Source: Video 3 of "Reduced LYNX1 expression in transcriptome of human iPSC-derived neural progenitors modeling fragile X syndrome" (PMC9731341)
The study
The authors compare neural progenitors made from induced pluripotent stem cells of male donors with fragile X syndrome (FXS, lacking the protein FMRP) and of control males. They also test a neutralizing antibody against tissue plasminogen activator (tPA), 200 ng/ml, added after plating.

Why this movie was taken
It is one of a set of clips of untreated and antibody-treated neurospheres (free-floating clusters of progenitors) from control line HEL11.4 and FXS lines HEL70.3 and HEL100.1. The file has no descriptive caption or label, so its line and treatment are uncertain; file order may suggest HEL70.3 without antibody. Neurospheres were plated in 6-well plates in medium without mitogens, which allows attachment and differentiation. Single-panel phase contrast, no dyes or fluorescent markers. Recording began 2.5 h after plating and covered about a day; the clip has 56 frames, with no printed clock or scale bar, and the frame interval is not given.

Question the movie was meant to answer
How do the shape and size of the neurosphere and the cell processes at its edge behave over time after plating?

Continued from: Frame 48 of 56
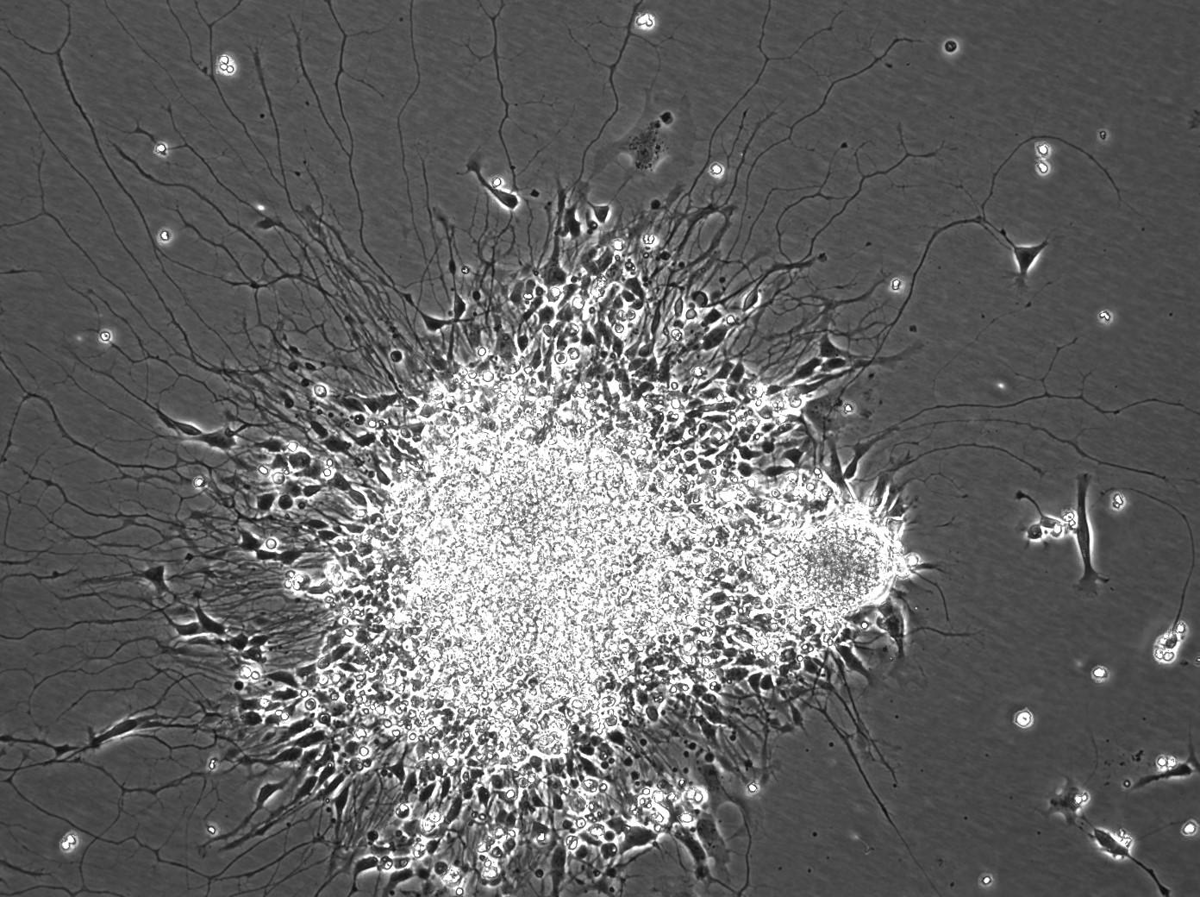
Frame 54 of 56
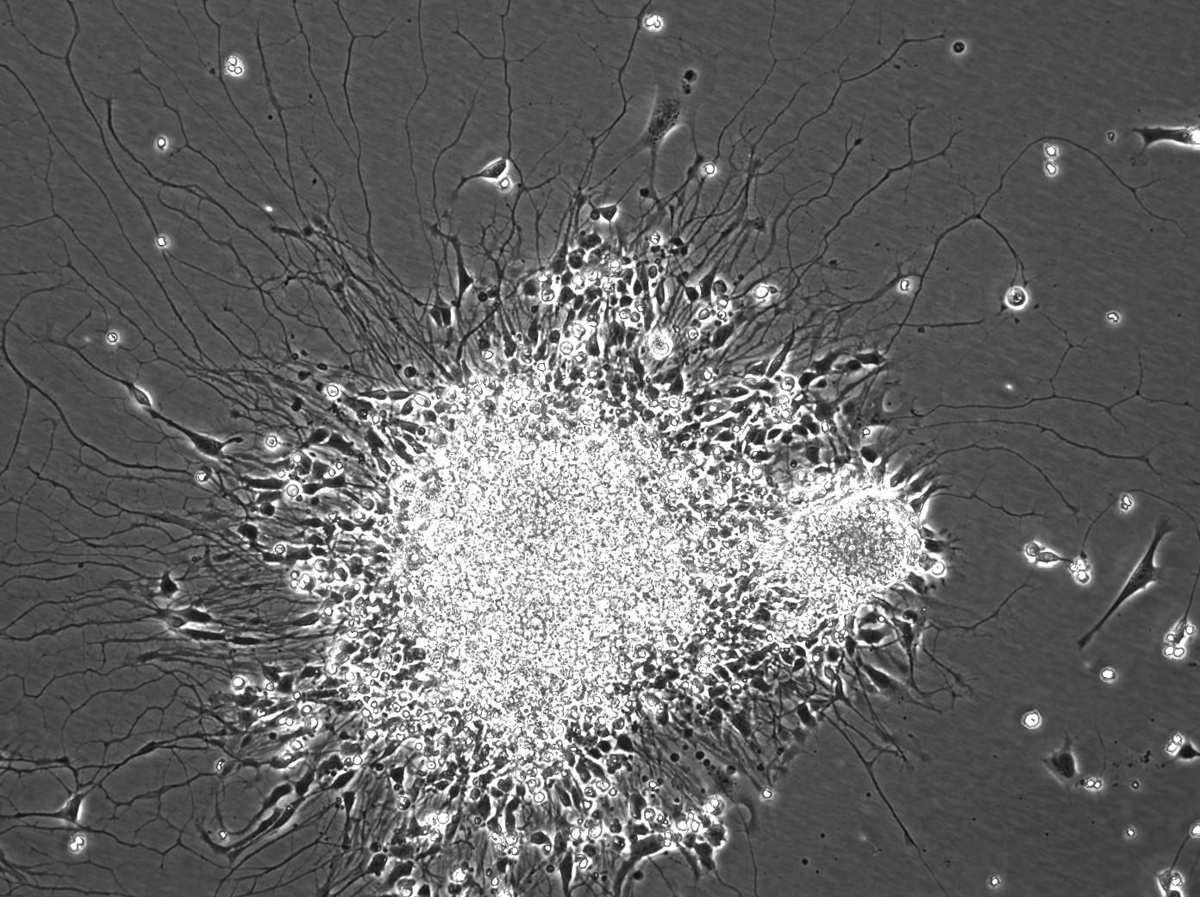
The neurosphere's fringe is still remodelling faster than its core is dispersing. The zone of separate somata around the core is no longer deepening, yet the long arc that held the detached leader has extended and the arbor beside it has gained length. The straight process beneath the smaller sphere has stayed stalled.

The leader itself elongated, shrank back and then rounded up within one step, leaving small remnants around it and staying round for the last few frames where the process curves down to it. Mitotic rounding is possible, since a cell loosens its adhesions then, but no daughters are visible; detachment or early death would look similar.

Polarity remains changeable elsewhere. The returned migrant contracted, left its cluster of round cells behind, moved farther from the smaller sphere, spread, and stretched along a new diagonal axis. Above the core, a broad flat cell narrowed into a spindle trailing a tail, while a nearby soma turned its long process back toward the core.

The smaller sphere's dense mass has shifted outward by about another fifth of its diameter, perhaps drawn by traction from its free-edge cells, which argues further against fusion into the core.

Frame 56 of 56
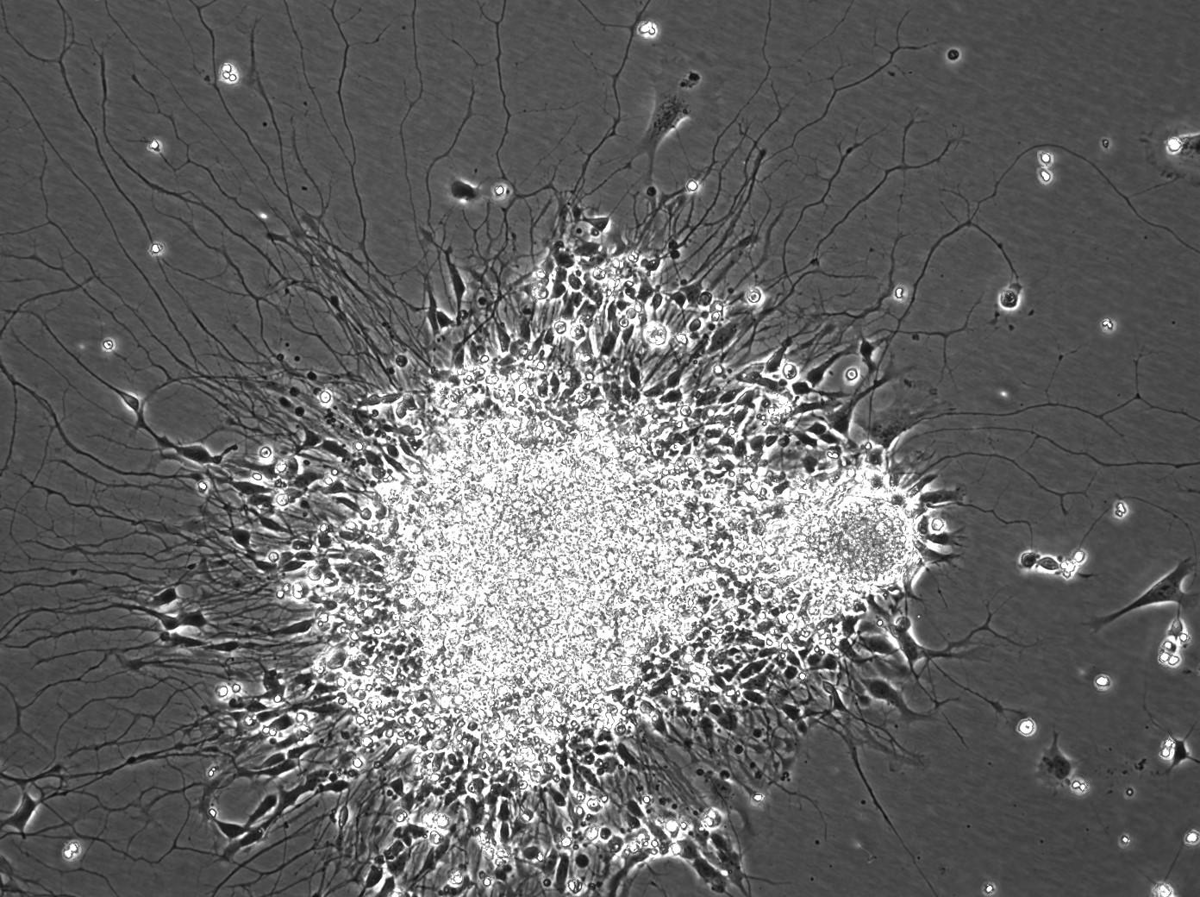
The neurosphere ends the clip still actively remodelling, with a largely intact core. The arc beside the detached leader has pushed on to the field edge, and a process from the smaller sphere's outer margin has lengthened toward a round single cell. The straight process beneath stays stalled.

Cell bodies still change shape and direction. The returned migrant broadened, swung its axis and moved farther from the smaller sphere. Above the core, the soma that had turned its process back contracted to a compact cell and shifted along that process, while the flat-bodied spindle beside it kept its tail. An outlying soma below jumped away from the core in one step, then held still. Where the spheres join, a cell has spread a broad, flat lamella.

The leader has become darker and irregular, with fragments around it and no daughters. It has now been round for well over an hour if the clip spans about a day, which weakens mitosis and favours early death, though re-spreading remains possible.

Overall, outgrowth has exceeded pruning while migration stayed reversible. Without a confirmed line or treatment, this clip alone cannot link that behaviour to FMRP or tPA.

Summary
After attachment without mitogens, neural progenitors turn a compact neurosphere into a radial culture: edge cells extend processes, then somata migrate outward. The frame interval is unknown; if 56 frames span about 24 h, the times after plating below are approximate.

At 2.5 h (frame 1), processes already ringed the larger sphere, while most somata hugged its core. By about 9 h (frame 15), processes were longer and branched, somata had left the rim, a leader had detached, and the smaller sphere was bridged to it. By about 17 h (frame 35), many processes extended toward or beyond the field edge and a zone of separate somata surrounded the core. That zone had roughly tripled in depth by about 20 h (frame 42) and then changed little, although processes kept lengthening, stalling locally, and making and breaking contacts. At the end (frame 56, about 26 h), the dense core persisted.

Extension probably relies on actin and microtubules, and soma movement on adhesion turnover and contractility; none was labelled. No division could be confirmed among the cells followed.

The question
The movie answers the question partly. The neurosphere changed from a round mass with a short fringe (frame 1) to an irregular, joined structure (frames 35 to 56). Its cell-dense footprint grew at least 2.7-fold, mainly through dispersing somata and their processes, while the dense core's radius grew only about 10 to 20% on the sides away from the smaller sphere. Edge processes lengthened and branched (frames 1 to 35) and kept extending later (frames 48 and 56), with local pruning, stalling and bending. Soma movement was often reversible.

Final process lengths cannot be measured because many tips left the field, and the joined smaller sphere complicates size and shape. Companion clips vary, two with shorter, denser fringes and one with similarly long, branching processes, but they too carry no line or treatment label. Nothing here can be attributed to FMRP loss or tPA blockade.

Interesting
1. The smaller sphere's dense centre moved by a little more than its own diameter, partly away from the larger core and partly round its rim. The drift was gradual, from about frame 12 to the end, once the bridge had formed. Its free-edge cells may pull it, or the bridge and spreading core may push it. I am confident of the shift, not the cause. Traction force microscopy, or laser-cutting the bridge or the protrusions, would separate these.

2. The detached leader associated with a long process, which then changed course and bowed toward it (frames 35 to 56). The cell may pull on the process, or the process may follow the cell. Confidence is moderate for coupling, low for force direction. Severing the contact and watching for recoil would test tension; a death dye would show whether the leader's final rounding and fragments mean death.

3. Free cells repeatedly reversed and switched between spread and spindle shapes, unlike the radial fringe. One reversed just after meeting a cluster of round cells, which then travelled with it (frames 36 to 49). They may lack stable polarity or a sphere-derived cue, respond to contact, or be another cell type. Confidence is high for switching, low for cause. Tracking plus post-movie staining for progenitor, neuronal and glial markers would help.

